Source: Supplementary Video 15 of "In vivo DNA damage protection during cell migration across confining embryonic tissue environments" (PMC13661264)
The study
The authors film neural crest cells migrating in living zebrafish embryos. In the trunk these cells move through narrow spaces between the somites and the neural tube. The authors ask how the nucleus copes with this confinement, and what the nuclear lamina protein LaminB2 does in it.

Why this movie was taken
It belongs to the LaminB2 overexpression experiments. Halo-tagged LaminB2 is driven only in neural crest (UAS-Halo-LaminB2 in Sox10::KalTA4;UAS-nls-emGFP embryos). Expression is mosaic, so cells with and without it can be compared in one embryo. The region is the mid trunk, anterior left, dorsal up. Left panel: overlay of nlsGFP (green, nuclear-localized GFP in neural crest) and Halo-LaminB2 (magenta, labelled with a fluorescent Halo ligand). Right panel: Halo-LaminB2 alone. Maximum projection of a confocal z-stack. Clock in hh:mm, 00:00 to 07:58, probably 2 min per frame (inferred from the frame count). Scale bar 20 µm. The black margins may come from drift correction (not stated for this movie).

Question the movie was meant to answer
What do the shapes of neural crest nuclei look like over time in cells with and without Halo-LaminB2?

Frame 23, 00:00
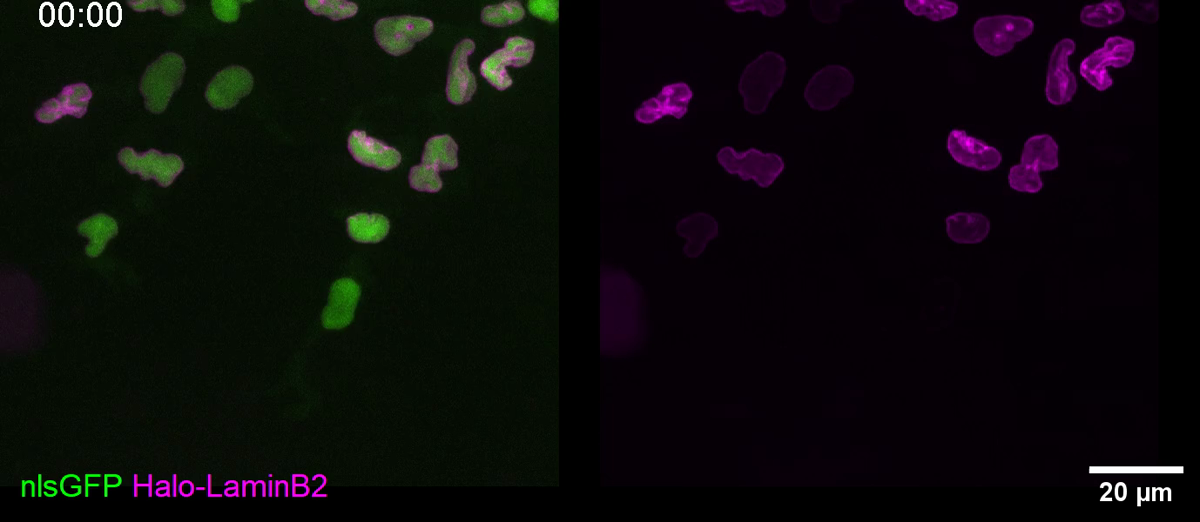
Trunk neural crest cells leave the dorsal neural tube and migrate ventrally in streams through the narrow space between neural tube and somites. The nucleus, their largest and stiffest organelle, must deform to pass. Its mechanics depend on chromatin and on the lamina, a filament meshwork under the inner nuclear membrane. B-type lamins such as LaminB2 stay membrane-anchored through a farnesyl tail. In cultured cells excess farnesylated lamin can make the envelope expand and fold, although full-length LaminB2 did not lobulate nuclei in one study [PMC9243388]. Mosaic Halo-LaminB2 therefore tests how extra lamina protein changes nuclear shape under the same tissue confinement.

Migration is already under way: most nuclei are dorsal, while two sparse files reach ventrally, presumably along neighbouring segments. nlsGFP is concentrated within the nuclei, so their envelopes are largely sealed. Halo-LaminB2 lines the nuclear rim, as expected for incorporation into the lamina, at graded levels. Several strong expressers are lobed or creased, with bright internal lines that are probably infolded envelope; one is pinched into two connected lobes. Two weak expressers are smooth ovals, and the ventral-most nucleus, with Halo signal near background, is smooth and only slightly waisted. Two nuclei in between, at roughly half the strong level, are a notched one (the second posterior cell) and a scalloped one in the anterior file, so contortion may be graded too. The match is imperfect, since a weak expresser leading the anterior file is bent. Confinement could cause that, so whether shapes recover over time will help.

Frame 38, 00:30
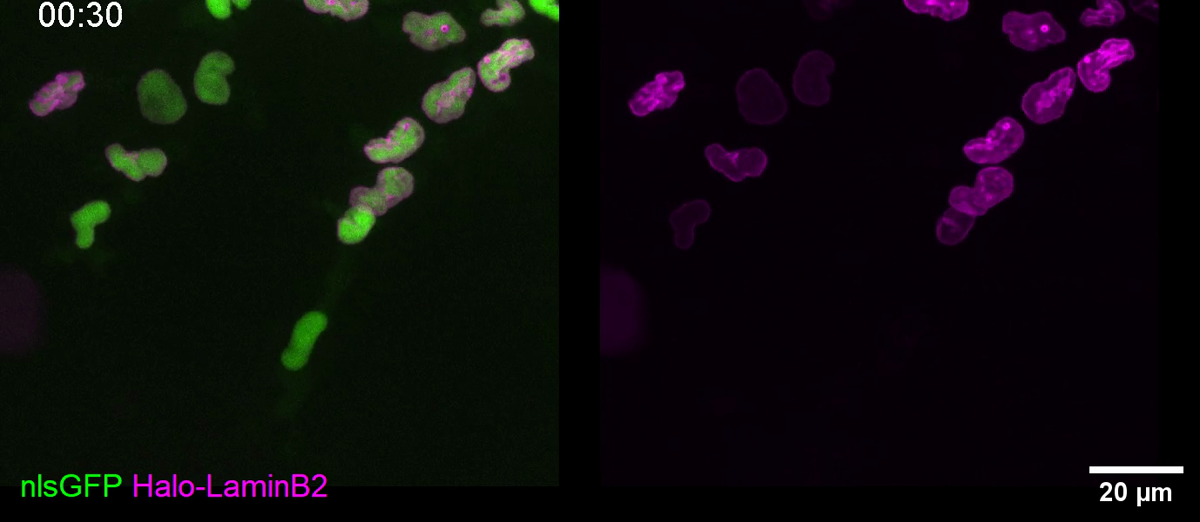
The posterior stream advances and tightens into a chain, and its cells handle their nuclei differently. The leader, almost without Halo-LaminB2, moves its nucleus about 11 µm ventrally, mostly in the first 16 min. The nucleus first tapers at its front, then becomes waisted and finally a more even rod, as expected for a compliant nucleus threading through a tight space. Contractile forces probably drive this, though no motor is labelled.

Behind it, the strongly expressing two-lobed nucleus moves up against the second cell, which has barely advanced. Its lobes lengthen and shift but its waist never disappears. The strong expressers behind it turn and broaden while keeping their bright creases, so these folds outlast changes in overall shape, consistent with excess envelope or lamina.

Low expression does not guarantee smoothness, however: one dorsal oval becomes deeply indented by 00:16 and stays bean-shaped, and the anterior leader's nucleus bends repeatedly without advancing. Persistence of folds may therefore distinguish the cells better than shape at one instant.

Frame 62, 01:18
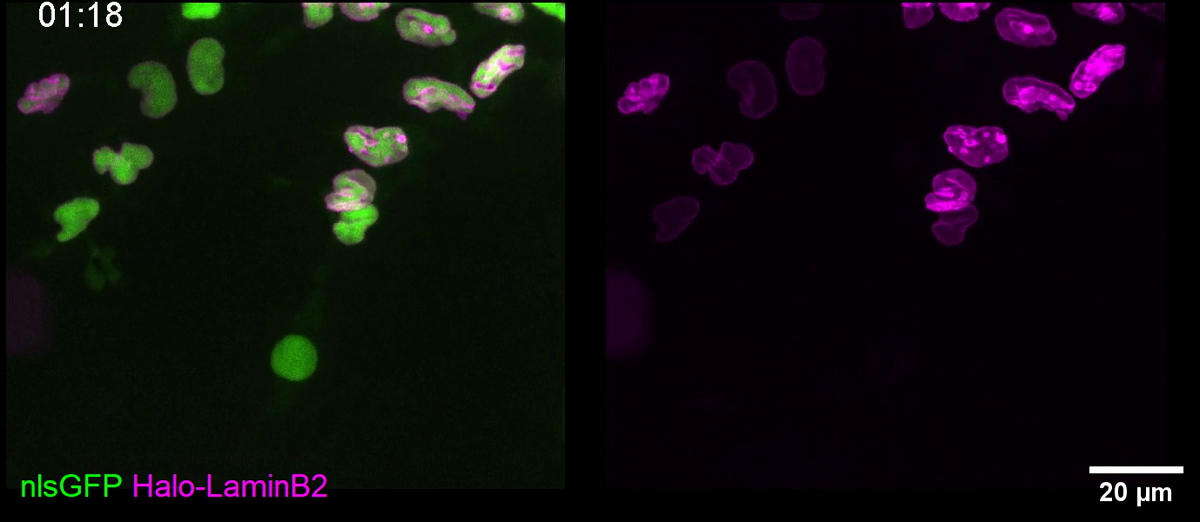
Nuclei with little Halo-LaminB2 are now showing how reversible their deformation is. The posterior leader advances only slightly, and its nucleus changes from a rod to an oval by 00:54 and a near-circle by 01:18. It may be recoiling as squeezing or pulling eases, or rounding well before division; nlsGFP stays inside, so the envelope has not opened. Another cell does open its envelope: at the dorsal edge of view, a weak expresser with bright nlsGFP spills it into a rounded cell body by about 00:34 and regains a bright nucleus by 00:50–00:58. Rounding followed by re-import suggests mitosis, although its division plane is out of view. Dorsally, the bean-shaped weak expresser regains a smooth oval as its smooth neighbour becomes indented.

The stalled posterior chain stays compact. Its strongly expressing two-lobed nucleus folds until the lobes stack; part of the brightening there is probably envelope overlapping in projection. The next cell back gains Halo-rich foci beside its persistent crease, and the one behind it elongates, keeping its folds and a small Halo-rich, nlsGFP-poor bud, probably a local envelope outpocketing.

Confinement or pulling still matters: the second cell's notch deepens into a cleft, and the scalloped nucleus in the anterior file becomes more deeply lobed. Both carry more Halo-LaminB2 than the nuclei that recover, so recovery separates the groups better than lobing does, though only in a few cells.

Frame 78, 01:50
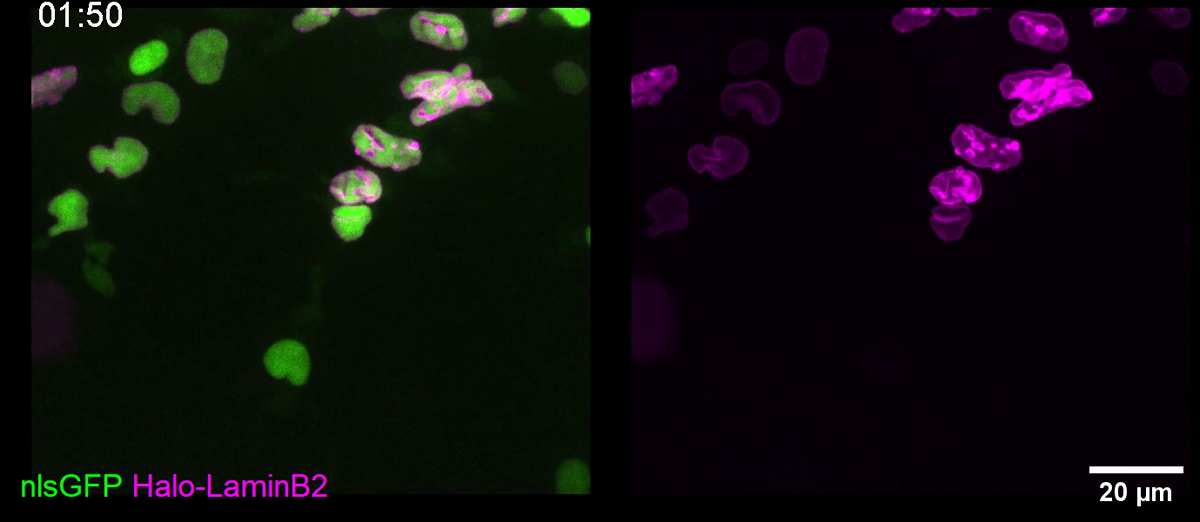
Strongly expressing nuclei can change their overall outline while keeping their wrinkled envelope. The two-lobed nucleus collapses into a compact, rounded shape by about 01:34, yet Halo-rich folds and foci still cross it at 01:50, so its surplus envelope or lamina has probably been packed into folds. Behind it, a foci-bearing nucleus narrows without losing its foci. Farther back, one strong expresser catches up with its neighbour and narrows to get by. By 01:38 its nucleus pushes out a leading lobe marked by ring-shaped Halo foci, and a thin neck spans the contact at 01:42–01:46. By 01:50 it lies as a long, ragged shape across the neighbour, a ring still at its leading tip. A folded, lamin-rich nucleus has therefore probably constricted to squeeze past another cell, though overlap in projection hides the exact boundary between the two.

The posterior leader, almost without Halo-LaminB2, barely advances; its round nucleus indents from about 01:28 into a smooth-edged bean. It retains nlsGFP and does not divide within this half hour, so its rounding was not immediate entry into mitosis. In the anterior file, the multilobed nucleus simplifies but keeps an internal fold, and its dorsal neighbour stays indented, so recovery at lower expression can be slow or incomplete.

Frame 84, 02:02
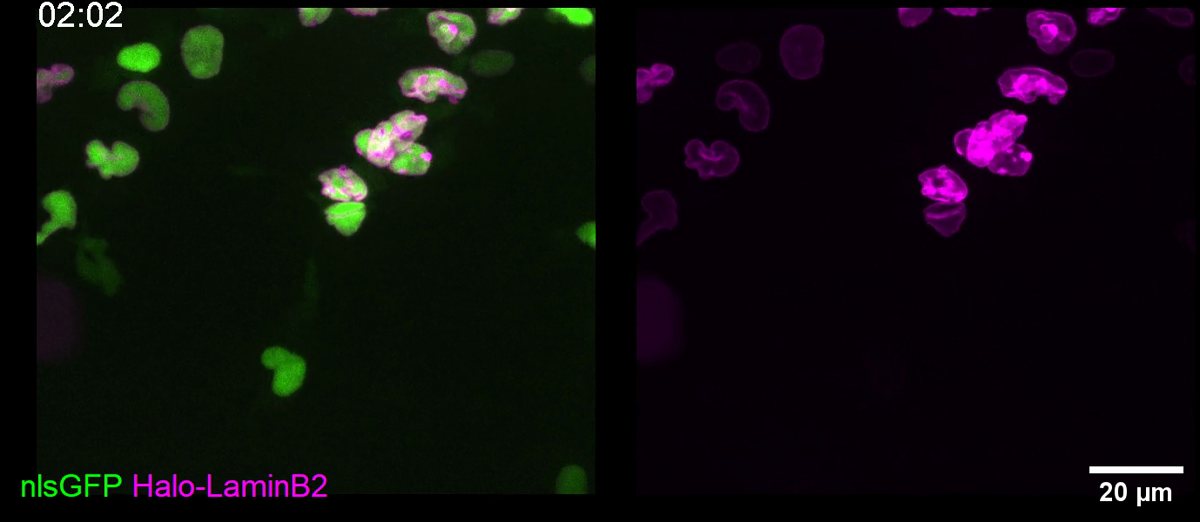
Strong Halo-LaminB2 expression does not stop a cell moving. The two overlapping strong expressers separate by 01:54, and the more ventral nucleus travels about 10 µm down the chain, overlapping the foci-bearing nucleus by 01:56–01:58. This confirms that the ragged pair were separate nuclei. The moving nucleus keeps its Halo-rich folds, and the one left behind stays elongated with a small bud. The foci-bearing nucleus keeps its foci but now appears bent and lobed around its neighbour, perhaps compressed or simply overlapped in depth. The chain's front barely advances, so crowding may be building behind it.

Dorsally, a weak expresser from the posterior offers a useful contrast: its oval nucleus stretches into a smooth rod as it moves roughly 16 µm anteriorly, then shortens slightly, without obvious folds. Yet stalled weak expressers still distort: the multilobed nucleus folds again, its dorsal neighbour curves further, and both leaders' nuclei bend more deeply. Low expression therefore permits smooth deformation but does not ensure it.

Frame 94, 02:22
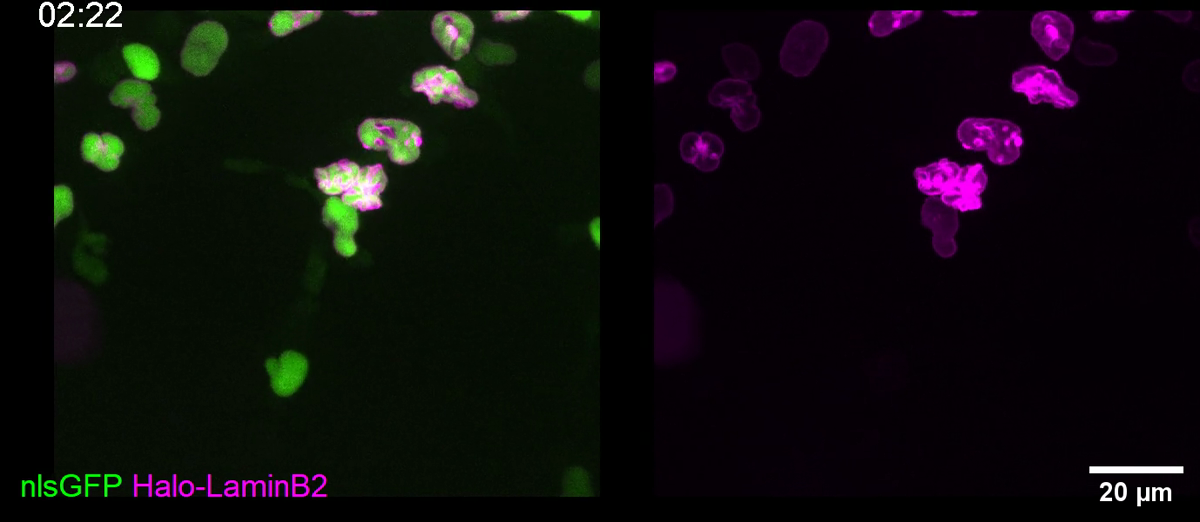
The posterior chain starts moving again, and its second cell unfolds its nucleus as it advances. The nucleus stays wedge-shaped with one crease until about 02:16, then pushes a narrow lobe ventrally from 02:18. By 02:22 it is a smooth hourglass with no visible crease, its tip 4–5 µm farther on. Pulling through a narrow gap has probably drawn out the slack envelope, although pushing from behind could contribute.

The strong expresser travelling down the chain slips past the foci-bearing nucleus and comes to rest against the compact strong expresser by 02:18–02:22. Both keep dense Halo-rich folds, so moving does not smooth this envelope. The overtaken nucleus emerges as a broad, gently indented oval with its foci intact, so much of its apparent lobing during the overtaking was overlap.

In the anterior file, the multilobed nucleus rounds up around radiating internal folds while its more weakly expressing dorsal neighbour becomes pinched, so unfolding at low expression is still not guaranteed.

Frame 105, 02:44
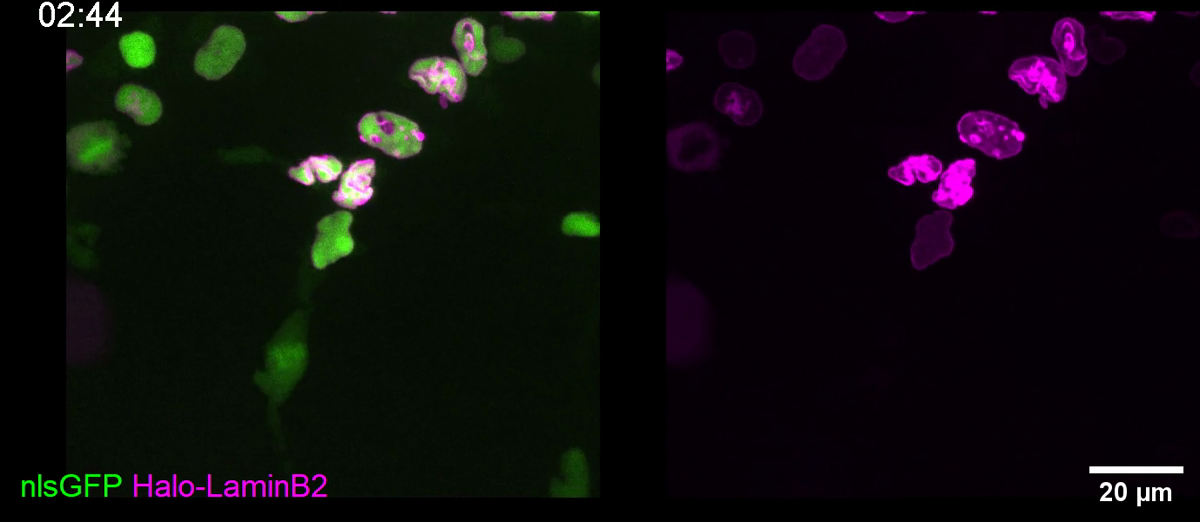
Two cells below the strong Halo-LaminB2 range now let their nuclear contents out, most likely by entering mitosis. In the anterior file, the nucleus with radiating folds spills nlsGFP into the cytoplasm from about 02:32, and by 02:44 a narrow band crosses the cell, probably chromosomes on a metaphase plate retaining some reporter. Its Halo-LaminB2 rim gives way to a faint, wider ring, probably lamin on dispersed membranes. The posterior leader, almost without Halo signal, follows between 02:36 and 02:40; nlsGFP fills its elongated body, with a faint central band. Rupture under confinement could also leak nlsGFP, but the bands favour division. The radiating folds were therefore perhaps prophase invaginations, added to a nucleus that was already scalloped.

In interphase neighbours, the second posterior cell's hourglass nucleus broadens and separates from the strong expressers. The compact strong expresser extends a pinched chain of lobes anteriorly from 02:38, its folds intact, while the one that had travelled down the chain stays behind it. The anterior file's horseshoe-shaped nucleus closes into an oval but keeps an internal Halo-rich fold, which could be a leftover crease or an invagination before its own division.

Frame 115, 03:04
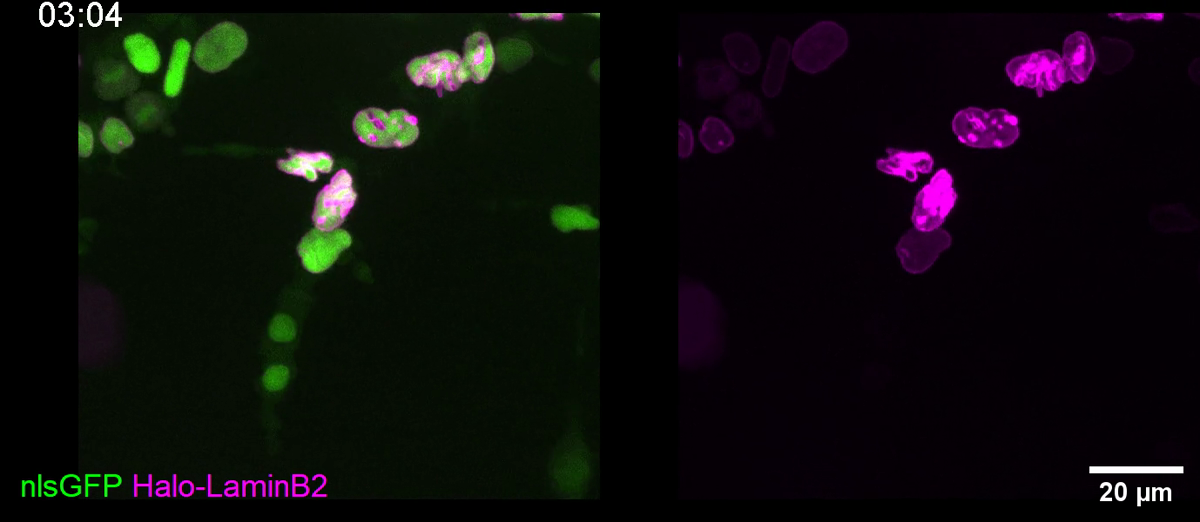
Cells with low or no Halo-LaminB2 now pass through division, confirming mitosis rather than rupture. The posterior leader's plate sharpens at 02:48, splits between 02:54 and 02:58, and yields two compact round nuclei along the migration path by 03:04. Their refilling with nlsGFP shows that sealed envelopes and nuclear import are returning. In the anterior file, the first dividing cell separates its chromosomes by about 02:50, and its daughters soon regain thin, mostly smooth Halo-LaminB2 rims. Its dorsal neighbour loses nuclear nlsGFP by 02:48 and divides by 03:04, so its internal fold was probably a prophase invagination. A fourth cell, ventral in the next posterior stream and almost without Halo signal, is deeply cleft at 02:46–02:50, smooths by 02:54 and floods with nlsGFP by 02:58, so a fold before mitosis does not need extra lamin.

Rebuilding the envelope can therefore reset nuclear shape. No strong expresser divides here, but in this tissue most leaders divide while migrating and most followers before [PMC9129880], so chain position could explain that. The strong expresser that had travelled down the chain lengthens into a compact oval against the second cell but keeps its dense folds, while its pinched neighbour ahead stays ragged. Dorsally, a weak expresser enters between two nuclei, tapered and then a smooth rod.

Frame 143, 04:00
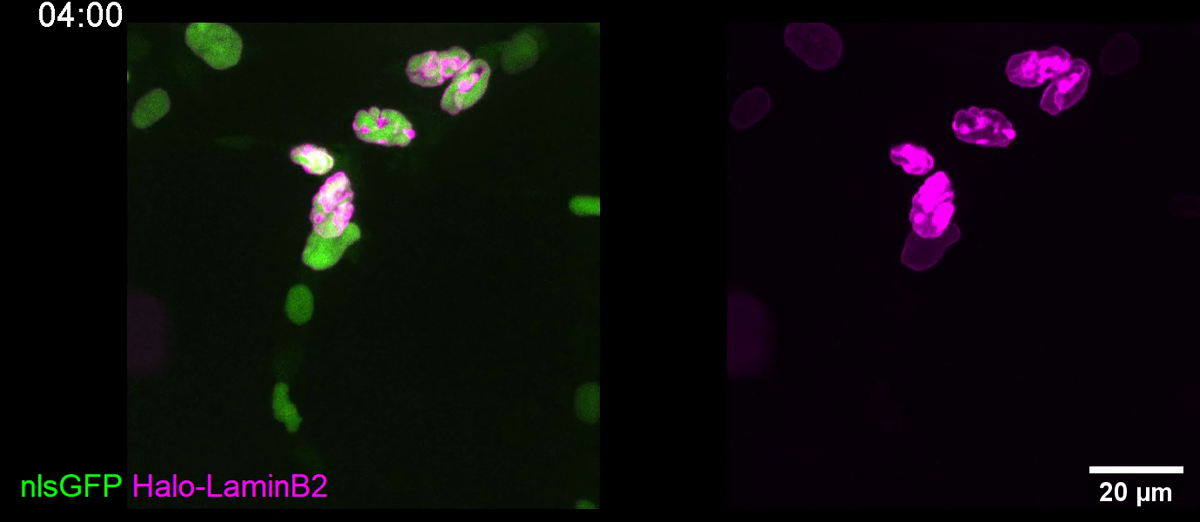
The posterior leader's two daughters now offer a natural comparison: sister nuclei, freshly rebuilt with almost no Halo-LaminB2, take different shapes. Their separation grows from about 11 to 22 µm. The rear sister falls back toward the second cell by 03:22 and stays a smooth oval. The front sister's nucleus tapers, then pinches into a dumbbell by 03:42 as it advances, and remains narrow and irregular at 04:00. Local confinement or pulling at the front probably explains the shapes, since division had just rounded both nuclei. The split in behaviour fits known biology: a leader's distal daughter keeps leading, while the proximal one retracts and becomes a follower [PMC9214262]. In the next posterior stream, the cell in mitosis has two chromosome masses about 13 µm apart by 03:14, and both daughters refill with nlsGFP by 03:22; the dorsal one lengthens into a smooth oval. In the anterior file, a newly divided weak expresser lengthens into a smooth rod by 03:32 and shortens to an oval.

Strong expressers change outline without clearing their folds. The ragged one compacts into a smoother form by 03:32, and the rearmost pair disengages into adjacent ovals, yet dense Halo-rich folds persist in all. The second cell's nucleus creases transiently but keeps its side lobe, so not every nucleus below the strong range rounds up.

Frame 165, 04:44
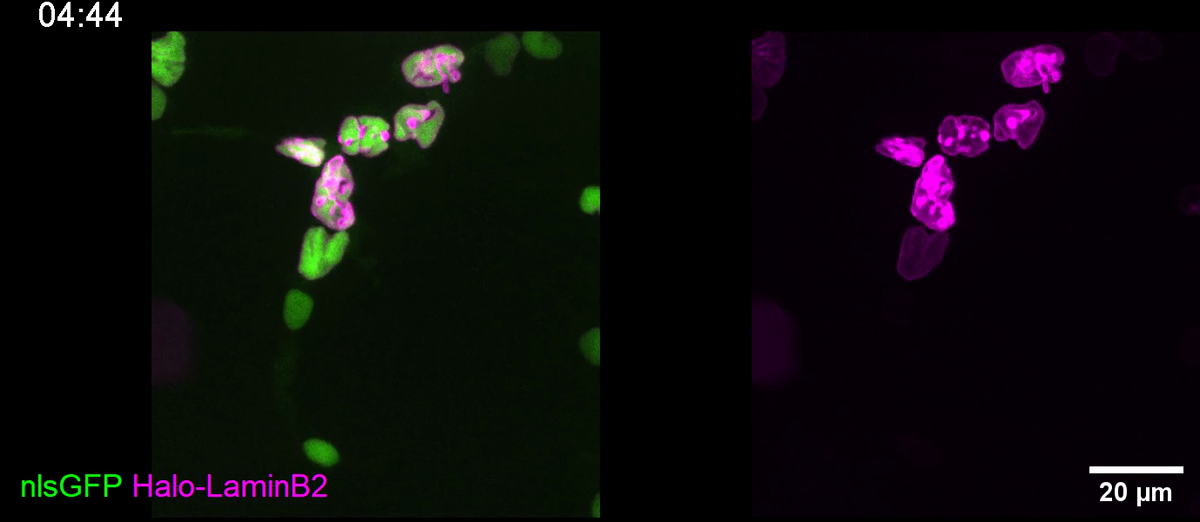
The front sister completes a nuclear squeeze and recovers, the clearest sign so far that a nucleus with almost no Halo-LaminB2 behaves elastically. By 04:08 most of its dumbbell has shifted into the leading lobe, leaving a small trailing knob that is absorbed between 04:14 and 04:22. The nucleus then stays a smooth oval, having travelled about 12 µm, mostly in the first 8–14 min. This burst followed by slow drift suggests that it cleared a local constriction, though the gap itself is unlabelled. The rear sister barely moves.

Strong expressers move without such recovery. One of the rearmost pair descends to the foci-bearing nucleus by 04:36 and becomes notched, keeping its central fold. Its departure uncovers the other, whose Halo-rich, nlsGFP-poor bud is still there and finger-like from 04:30, so this outpocketing lasts for hours. The compact one bends into a bean and separates from the second cell, its dense folds intact.

The second cell splits lengthwise into two lobes, and an anterior dorsal weak expresser creases by 04:36. Confinement or prophase folding could explain either; nlsGFP loss would support mitosis.

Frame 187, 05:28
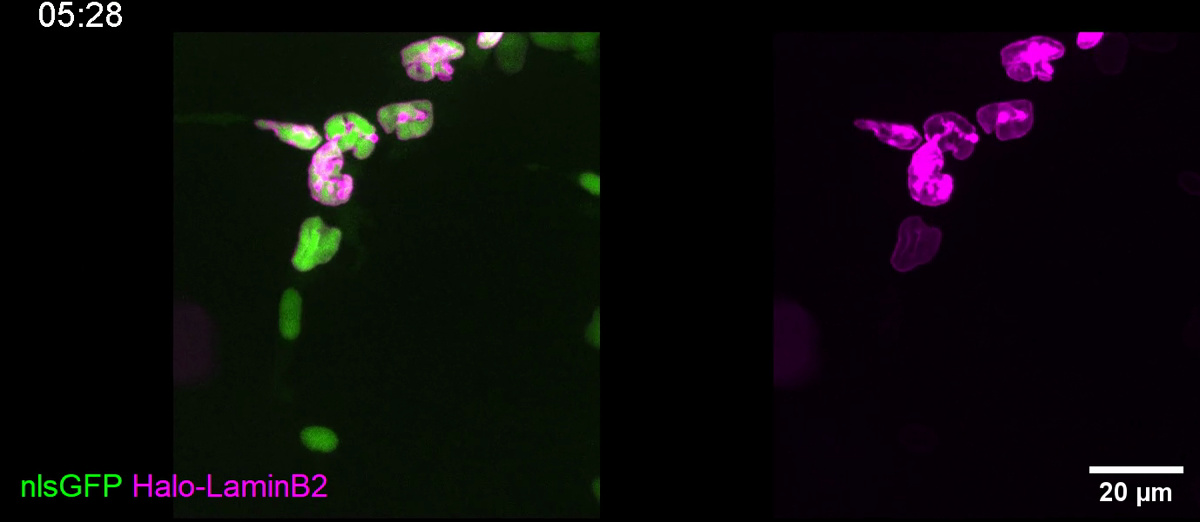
Tissue crowding and pulling keep reshaping the strong expressers without clearing their Halo-rich folds. The ragged anterior one draws its nucleus into a narrow tip from about 05:14, pointing along a faint nlsGFP-positive strand, probably its own cell process, so traction or a tight gap may be pulling on it. The compact one curls from a bean into a C, and the foci-bearing nucleus arches against its dorsal end, lowering a lobe beside it. The notched one behind becomes boxier around its persistent central fold.

The rear sister, almost without Halo-LaminB2, stretches into a smooth rod by 05:28 as it edges away from the second cell, while the front sister rounds briefly and returns to a smooth oval. The weakly expressing second cell keeps nlsGFP in its nucleus throughout, and its cleft becomes shallow by 05:28 with an internal crease remaining. Partial recovery after 44 min makes prophase folding less likely there. The creased anterior dorsal cell leaves view, so its fate stays unknown.

